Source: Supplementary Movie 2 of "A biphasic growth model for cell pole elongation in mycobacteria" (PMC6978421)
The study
Mycobacteria are rod-shaped bacteria that add new cell wall at their ends (poles). At each division every daughter gets one pole from the mother (old pole) and one made at the division site (new pole). The authors use time-lapse atomic force and optical microscopy to measure how each pole elongates, and ask what might control this.

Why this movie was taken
To follow Wag31 (also called DivIVa), a protein that acts as a scaffold for recruiting cell wall synthesis enzymes, during growth and division. The strain is M. smegmatis expressing Wag31 fused to GFP; no drug or other treatment is mentioned. Single panel: phase-contrast in grey with Wag31-GFP fluorescence in green. For optical time-lapse, cells grow in a microfluidic device, between a glass coverslip and a semipermeable membrane, under flowing 7H9 medium at 37 °C (100× objective). The printed clock runs from 0.0 to 16.5 h over 100 frames, so about 10 min per frame. Scale bar 5 µm. The paper does not identify the long diagonal line in the background.

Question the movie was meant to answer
Where is Wag31-GFP in the cells, and how do its position and brightness change, if at all, as cells grow and divide?

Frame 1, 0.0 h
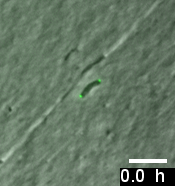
A single *M. smegmatis* rod is set up to grow from its two ends, with Wag31-GFP concentrated in one compact focus at each pole and no detectable focus along the side wall or at midcell. Unlike *E. coli* or *Bacillus*, which insert wall along their flanks, mycobacteria build new peptidoglycan, arabinogalactan and mycolic-acid layers just behind the tips. Wag31 is known to self-assemble on strongly curved membrane and to help organise the wall-synthesis machinery there, so each focus marks a likely growth zone, although the GFP reports scaffold position and amount, not synthesis itself.

The cell is about 3.3 µm long, gently curved, with no visible constriction or midcell Wag31. It is therefore probably early in its cycle, before the division site has matured.

One pole should be inherited and the other made at the last division. The focus at the lower pole looks slightly larger and brighter; in other work the old pole usually carries more Wag31 and elongates faster, so this may be the old pole, but one frame cannot establish that.

The movie can now test whether the two foci stay unequal, when Wag31 arrives at the division site, and how quickly newly made poles build up their own scaffold.

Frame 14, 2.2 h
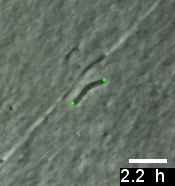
The rod elongates without dividing, and its two ends do not advance alike. The pole-to-pole distance goes from about 3.2 to 5.1 µm. The lower pole advances fairly steadily, by about 1.4 µm, while the upper pole barely moves for roughly the first hour and then pushes outward by about 0.5-0.6 µm. Because its start is delayed, the upper pole is probably the new pole, and this strengthens the earlier guess that the lower pole is the old one. Sliding of the whole cell could contribute, but the background shifts much less.

Wag31 stays at both advancing tips, as expected if wall is inserted just behind the scaffold and carries it forward. The upper pole also gathers more of it: its GFP is somewhat weaker than the lower pole's until about 0.7 h, steps up at 0.8 h, just before that pole visibly speeds up, and is about 50% above its starting level by 2 h, while the lower pole changes little. Wag31 was already there during the slow phase, so presence alone is not enough. Scaffold build-up might help start fast growth, or both might follow enzyme recruitment or wall maturation; one pole cannot decide, and a small focus change could exaggerate the step. Midcell still lacks Wag31 and a visible constriction.

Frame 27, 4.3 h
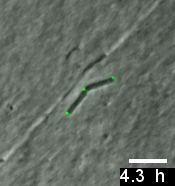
The cell now builds a third Wag31 assembly at its division site while both poles keep growing. A very faint midcell signal appears at about 3.0 h, is a clear focus by 3.5 h and persists to 4.3 h, near the middle of the rod (segments of roughly 3.8 and 4.0 µm). The gentle bend sharpens there into a kink as the focus becomes clear, suggesting that a septum now divides the rod mechanically. In other work Wag31 joins the division site late, after FtsZ (PMC9678360), and probably marks the future new poles here. The daughters remain attached, and these images cannot show whether their cytoplasms are already separate.

The polar foci persist: the lower one brightens while the upper one dims by roughly a fifth, so midcell assembly does not drain both poles alike. In a companion recording of photoconverted Wag31, bands that form after conversion contain converted protein, so at least part of a division-site assembly can come from Wag31 made earlier. The lower pole advances about 1.5 µm and the upper about 1.2 µm, so the upper pole's later, faster phase has nearly closed the gap. Total length reaches about 7.9 µm.

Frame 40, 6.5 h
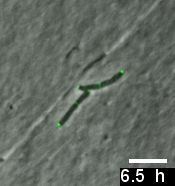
The cell completes division by splitting its midcell Wag31 assembly between two new poles, confirming the earlier expectation. The single focus stretches, resolves into two by about 5.8 h, and stays with each daughter's end as the poles slide past one another. These new poles carry only about half as much Wag31-GFP as the outer, older ones.

Both daughters elongate from roughly 3.9 to 6 µm and already start another round. Wag31 appears faintly inside the upper daughter by 5.8 h and the lower by 6.2 h; both are distinct bands by 6.5 h, about 3 h after the mother's. Each lies closer to the new pole (about 2.8 versus 3.4 µm, and 2.2 versus 3.6 µm), so the granddaughters should be unequal.

From 5.8 h, the upper daughter's band serves as a landmark: wall on both sides lengthens by about 0.4-0.5 µm, so its new pole is probably growing despite its weaker Wag31. While the new poles abutted, their growth could have pushed the daughters apart, so an earlier lag cannot be judged.

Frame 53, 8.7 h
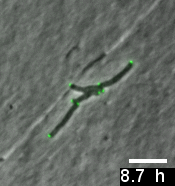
Both daughters complete division, making four cells with Wag31 at all eight poles. Each division-site band resolves into two foci, starting at 7.2 h in the upper daughter and clear in both by 7.7 h, roughly 1.5-2 h after the bands appeared. The new ends then slide past each other as growth pushes the cells side by side.

The predicted inequality holds: the outer granddaughters, which keep the oldest poles, reach about 5.1 and 5.5 µm, against about 4.4 and 3.7 µm for the inner ones.

The outer cells now give the clearest test of pole timing. From 7.7 to 8.7 h their old poles advance about 0.8-0.9 µm, while their newborn poles move little (at most about 0.3 µm). These newborn poles also carry less Wag31-GFP, rising from about two thirds to about three quarters of the old-pole level. That supports a new-pole lag during which the scaffold is still building up. Amount is not the whole story, however: between 6.5 and 7.0 h the poles made at the first division lengthened at about 60-80% of their old partners' pace while still only about half as bright. Enzyme recruitment or wall maturation may also be limiting. The inner cells also elongate, but sliding obscures each pole's share. No new midcell Wag31 is visible.

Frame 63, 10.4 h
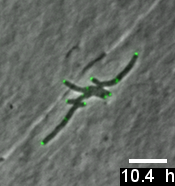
The four cells enter a third round of Wag31 assembly at their division sites, but not strictly by pole age. The upper outer cell goes first, with a faint internal signal by 9.0-9.2 h and a distinct band by 9.7 h. The lower outer cell and the upper inner cell both show faint signals by about 9.5 h and clear ones by about 10.0-10.2 h; the lower inner cell, the shortest at birth, is last, at about 10.4 h. The order roughly follows starting length, so cells may simply reach a division-ready size at different times. The outer bands again lie nearer the younger pole (about 3.5 versus 4.4 µm), repeating the unequal partition. No new band has clearly split.

The outer cells' new poles have meanwhile left their lag. In the upper outer cell, the newborn pole is nearly still until about 9.0 h and then advances at about 0.8 µm/h; measured from its band, both sides lengthen by roughly 0.6-0.8 µm between 9.5 and 10.4 h. The change comes about 1.5-2 h after separation, as that pole's Wag31 climbs from about 70% to 80-90% of the old pole's. Scaffold build-up thus accompanies take-off, although wall maturation or synthase activation could be driving both.

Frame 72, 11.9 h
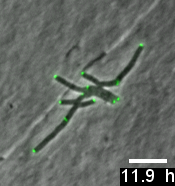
The four cells keep elongating at both poles while their division sites mature, and none of the bands has clearly resolved into two poles. The outer cells reach roughly 10.7 to 11 µm, and the inner cells about 8 to 9 µm. The lower outer cell's Wag31 band becomes sharper and spans the rod, while the upper outer cell kinks at its band, consistent with a weakened septal junction. These bands are now about 2 h old, the age at which earlier ones split, so separation is probably near.

The lower outer cell shows directly where wall is added. Its band and the bend nearer its younger pole stay in place, about 2.5 µm apart, while both tips advance. Extension is thus confined to the end regions, near the Wag31 foci, rather than spread along the flank.

The younger ends are now almost level with the old: about 1.3–1.4 versus 1.5–1.6 µm in 1.5 h. The newborn-pole deficit therefore looks like a temporary lag, not a permanently slower pole.

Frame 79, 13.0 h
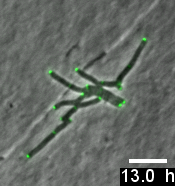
The outer cells now divide, and their daughters' next division sites appear almost at once, so successive cycles overlap. In the lower outer cell, the Wag31 band resolves into two foci by about 12.7 h, and the new ends have slipped past each other by 12.9 h. This abruptness fits a mechanical break of the septal junction, as reported in other work. The upper outer cell's band also resolves into two at its kink. These bands split at nearly 3 h old, so Wag31 age does not set a fixed countdown.

Wag31 is already faintly visible inside the lower cell's outer half by about 12.4 h, before separation, and all four halves have bands by 13.0 h. Each lies nearer the new pole (about 2.2–2.9 versus 3.4–4.6 µm). The inner cells also gain faint internal signals, although their earlier bands have not clearly split.

The outer cells' pre-existing poles, old and younger alike, advance roughly 0.8–1.1 µm, supporting a lag confined to newborn poles.

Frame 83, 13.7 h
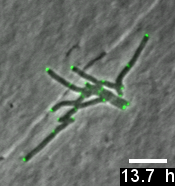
The two inner cells now divide, completing the round, while all the daughters gather Wag31 for their next division sites. The upper inner cell's band resolves into two foci by about 13.3 h and the lower inner cell's by about 13.7 h, each more than 3 h after it became visible; the new ends begin to slip, leaving Wag31-tipped stubs at the edge of the crowded centre. Bands in the outer-cell daughters sharpen, and two internal foci become distinct by 13.4 h in the adjacent inner-cell halves, about 3.8 µm from their outer tips.

The lower outer cell's daughters refine the lag idea. Measured from its band, the outermost daughter gains about 0.7 µm toward its oldest pole but only 0.3-0.4 µm toward its newborn pole. Its sister gains about 0.3 µm on the newborn side and 0.4 µm on the other. Newborn poles therefore seem to start slowly rather than stay silent, although tip rounding could add to the small gain. They also start dim: both carried a little under half the oldest pole's Wag31-GFP at 13.0 h, and the outermost daughter's has reached nearly 60%. In the upper outer cell, the new ends slide further apart, mixing movement with growth.

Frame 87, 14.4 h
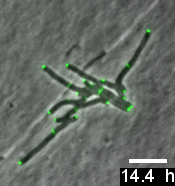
The newborn poles left by the outer cells' last division are probably moving out of their slow phase. Measured from the internal Wag31 bands, both newborn sides of the lower pair gain about 0.4-0.5 µm, against about 0.3 µm over the previous 0.7 h, and one upper newborn side also gains about 0.45 µm. The increase is small and comes 1-1.5 h after separation. Over the same interval the lower pair's newborn foci brighten from about half to about 70% of the oldest pole's level, so scaffold and growth rise together, which fits gradual activation rather than a sudden switch. The outermost, oldest poles still lead at 0.6-0.7 µm. The lower inner sister grows about equally at both ends, so inherited poles do not always win.

Division sites mature without any clear new split. Two neighbouring bands in the crowded centre sharpen across adjacent inner cells, whose outer tips extend about 0.6 µm. The ends made by the inner cells' division slide apart, confirming that they have separated. The curved inner cell shows a faint possible new band at 14.4 h, about 3 µm from its tip, which still needs confirmation.

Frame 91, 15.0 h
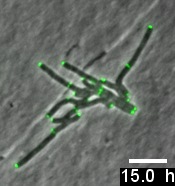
The newborn poles have now almost caught up with the older ones, about 2 h after the outer cells separated. Measured from the nearly stationary internal Wag31 bands, the newborn sides gain about 0.45-0.5 µm in the lower pair and roughly 0.5-0.6 µm in the upper pair, against about 0.6 µm at the oldest poles. This repeats the delay seen after the previous division, so it probably reflects a maturation step that each new pole must pass. Wag31 amount follows only loosely: the outermost lower daughter's newborn focus climbs to about 80% of the oldest pole, while its sister's levels off near 60% although it grows nearly as fast. In the crowded centre, some younger ends advance only 0.3-0.45 µm, but cell assignments remain tentative there.

The curved inner cell does have a division site: its faint band persists and strengthens in place, confirming the earlier possibility, while its tip moves from about 3 to 3.5 µm away.

No separation is complete, but the bands of the outermost lower daughter and of the lower inner sister now show two lobes, lying mainly across the rod. They could be scaffold around the septal perimeter or two new ends starting to slip sideways; the lobes are still too close to tell.

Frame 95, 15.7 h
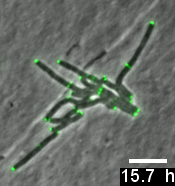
The outermost cell of the lower lineage divides, and its inner sister does so at nearly the same time. In the outermost cell the Wag31 band resolves into two foci by about 15.3 h, and by 15.7 h each marks the end of a daughter, the ends having slipped side by side. The inner sister's two-lobed band also resolves by about 15.2-15.3 h, and its foci are about 0.6 µm apart by 15.7 h, so separation is probably under way there too. Both splits come 2.5-3 h after the bands appeared, like the previous generation's.

The new outer daughter already has a faint internal Wag31 band, visible by about 15.4 h, so division-site assembly again overlaps separation. It lies about 4.6 µm from the oldest pole and 2.9 µm from the newborn one, repeating the unequal partition. Its newborn pole starts dim, at a little under half the oldest pole's Wag31.

Elsewhere the outward-facing tips advance 0.5-0.7 µm, while several mature bands remain unsplit, including the upper outer cell's. Sisters in the lower lineage are thus nearly synchronous while the upper lineage lags behind them. At the tip of the curved inner cell, two Wag31 foci converge; these are growing tips of different cells meeting, not a division.

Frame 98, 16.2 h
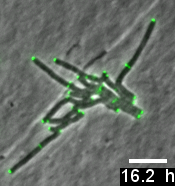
Division spreads to the upper lineage as the proximal daughter of the upper outer cell splits. Its Wag31 band resolves into two foci at about 15.8 h, and by 16.2 h these are about 0.6 µm apart on a pair of new ends that lift out of the cluster together, as happens when a septal junction opens like a hinge. In the lower inner sister the ends have moved about 1 µm apart, confirming its separation. The outermost upper cell still has not split its own band after about 3 h, though its oldest side gains roughly 0.45 µm. Elongation therefore continues while separation waits, perhaps for wall hydrolysis or enough mechanical stress at the septum.

The outermost lower daughter turns its young Wag31 assembly into a band across the rod while its poles extend unequally. Measured from that band, which barely moves, the oldest side gains about 0.55-0.6 µm and the newborn side about 0.35 µm, in the first hour after the new ends became distinct. That is again a slow start rather than silence, in a pole still carrying only about half the oldest pole's Wag31, although reshaping of the new ends could contribute.

In the crowded centre, two adjacent inner cells strengthen a faint shared line of Wag31 into clear bands by 16.0-16.2 h, about 3.8 µm behind tips that advance roughly 0.5 µm. A weaker spot in a neighbour may be another new site.

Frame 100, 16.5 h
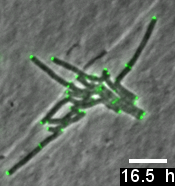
The outermost upper cell abruptly changes shape and is probably starting to separate. Between 16.4 and 16.5 h the part between its long-unsplit band and the cluster turns from a smooth curve into a straight segment with a sharp corner, and in the same step the band's two lobes move from about 0.3 to 0.5 µm apart. That is too fast for wall growth, so bending stress has probably been released as the septal junction gives way; one time point cannot prove it. A Wag31 focus becomes distinct at the corner, about 2.4 µm from the band. A faint signal lay near that bend from about 16.2 h, so it is probably the next division site, assembling before the previous separation is finished, rather than a pole exposed by the movement.

In the outermost lower daughter, the oldest side gains about 0.35 µm from its band and the newborn side about 0.3 µm, while the newborn focus brightens from about half to 60% of the oldest pole's. About an hour after separation, the younger pole is thus approaching parity in growth before it does so in Wag31, although the interval is short. Other outward tips advance 0.25-0.4 µm, and the paired inner bands sharpen. As the movie ends, Wag31 still caps growing poles and marks division sites; new poles gain it as they mature, but its presence alone does not set the growth rate or separation time.

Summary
Each *M. smegmatis* rod extends near its ends, where Wag31 scaffolds sit, and makes new ends by division. The starting cell carried Wag31 at both poles (0.0 h). Its lower pole extended steadily, while the upper, probably the new pole, started about an hour late as its Wag31 rose. Wag31 gathered at midcell from 3.0 h and resolved into two new poles by about 5.8 h. The daughters assembled bands at 5.8-6.5 h and divided at 7.2-7.7 h.

The four granddaughters formed bands at 9.0-10.4 h. The outer cells divided near 12.7-13.0 h and the inner cells at 13.3-13.7 h. Next-round bands were appearing by 12.4-13.0 h. The two daughters of the lower outer cell divided again from about 15.3 h and the proximal upper daughter at about 15.8 h; the outermost upper cell was probably starting to separate at 16.5 h.

After division, newborn poles usually grew slowly and approached the pace of older poles after about 1-2 h, while their Wag31 built up. By 16.5 h the cells formed a crowded microcolony of mixed division stages, with some central assignments uncertain.

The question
The movie answers location clearly. Wag31-GFP caps the poles (0.0 h), appears internally before separation (6.5 h, in both daughters), and passes to both new poles when the site splits (13.0 h, lower lineage). The cycle repeats through 16.5 h, and polar Wag31 persists throughout.

Brightness changes too. Division-site signals strengthen from faint spots to bands (compare 13.0 and 15.0 h). Newborn poles start at about 45-70% of the oldest lower pole's signal and generally rise to 75-95% over 2-4 h, while the oldest poles do not fade. In the upper outer cell this rise accompanies the move from slow to fast growth (8-10 h). The match is loose: the first division's new poles were already lengthening at 60-80% of their partners' pace at half the brightness (6.5-7.0 h). Clipped pixels at the brightest poles, focus and crowding make these ratios approximate, and Wag31 presence does not predict when a cell separates.

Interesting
1. Newborn poles grow slowly while gaining Wag31. Build-up may trigger fast growth, or both may follow synthase recruitment or wall maturation. In other work a Wag31 point mutant that still reaches the poles loses most new-pole elongation (PMC9878328), so Wag31's activity as well as its amount may matter. I am fairly confident of the lag and the build-up, less of cause. Pulse-chase with fluorescent D-amino acids, alongside calibrated Wag31 levels and a tagged synthase, could separate these.

2. In measured outer lineages, Wag31 bands form nearer the younger pole (at 13.0 h, 2.2-2.9 versus 3.4-4.6 µm). Unequal growth before the band forms, or chromosome position, could set this bias. Confidence is moderate to high, from few related cells. Tracking FtsZ and nucleoids with pole age, then perturbing one pole's growth, would test it.

3. Band assembly recurs roughly every 2.5-3.5 h, while separation takes about 1.5 to 3.5 h afterwards, sometimes overlapping the next assembly. Another tagged strain averaged 69 min from midcell signal to split foci (PMC10714820), so this step varies widely. Assembly and mechanical release may have different controls. Confidence is moderate. Membrane dyes, cytoplasmic photobleaching and septal-hydrolase depletion, with AFM, could distinguish cytokinesis from separation.

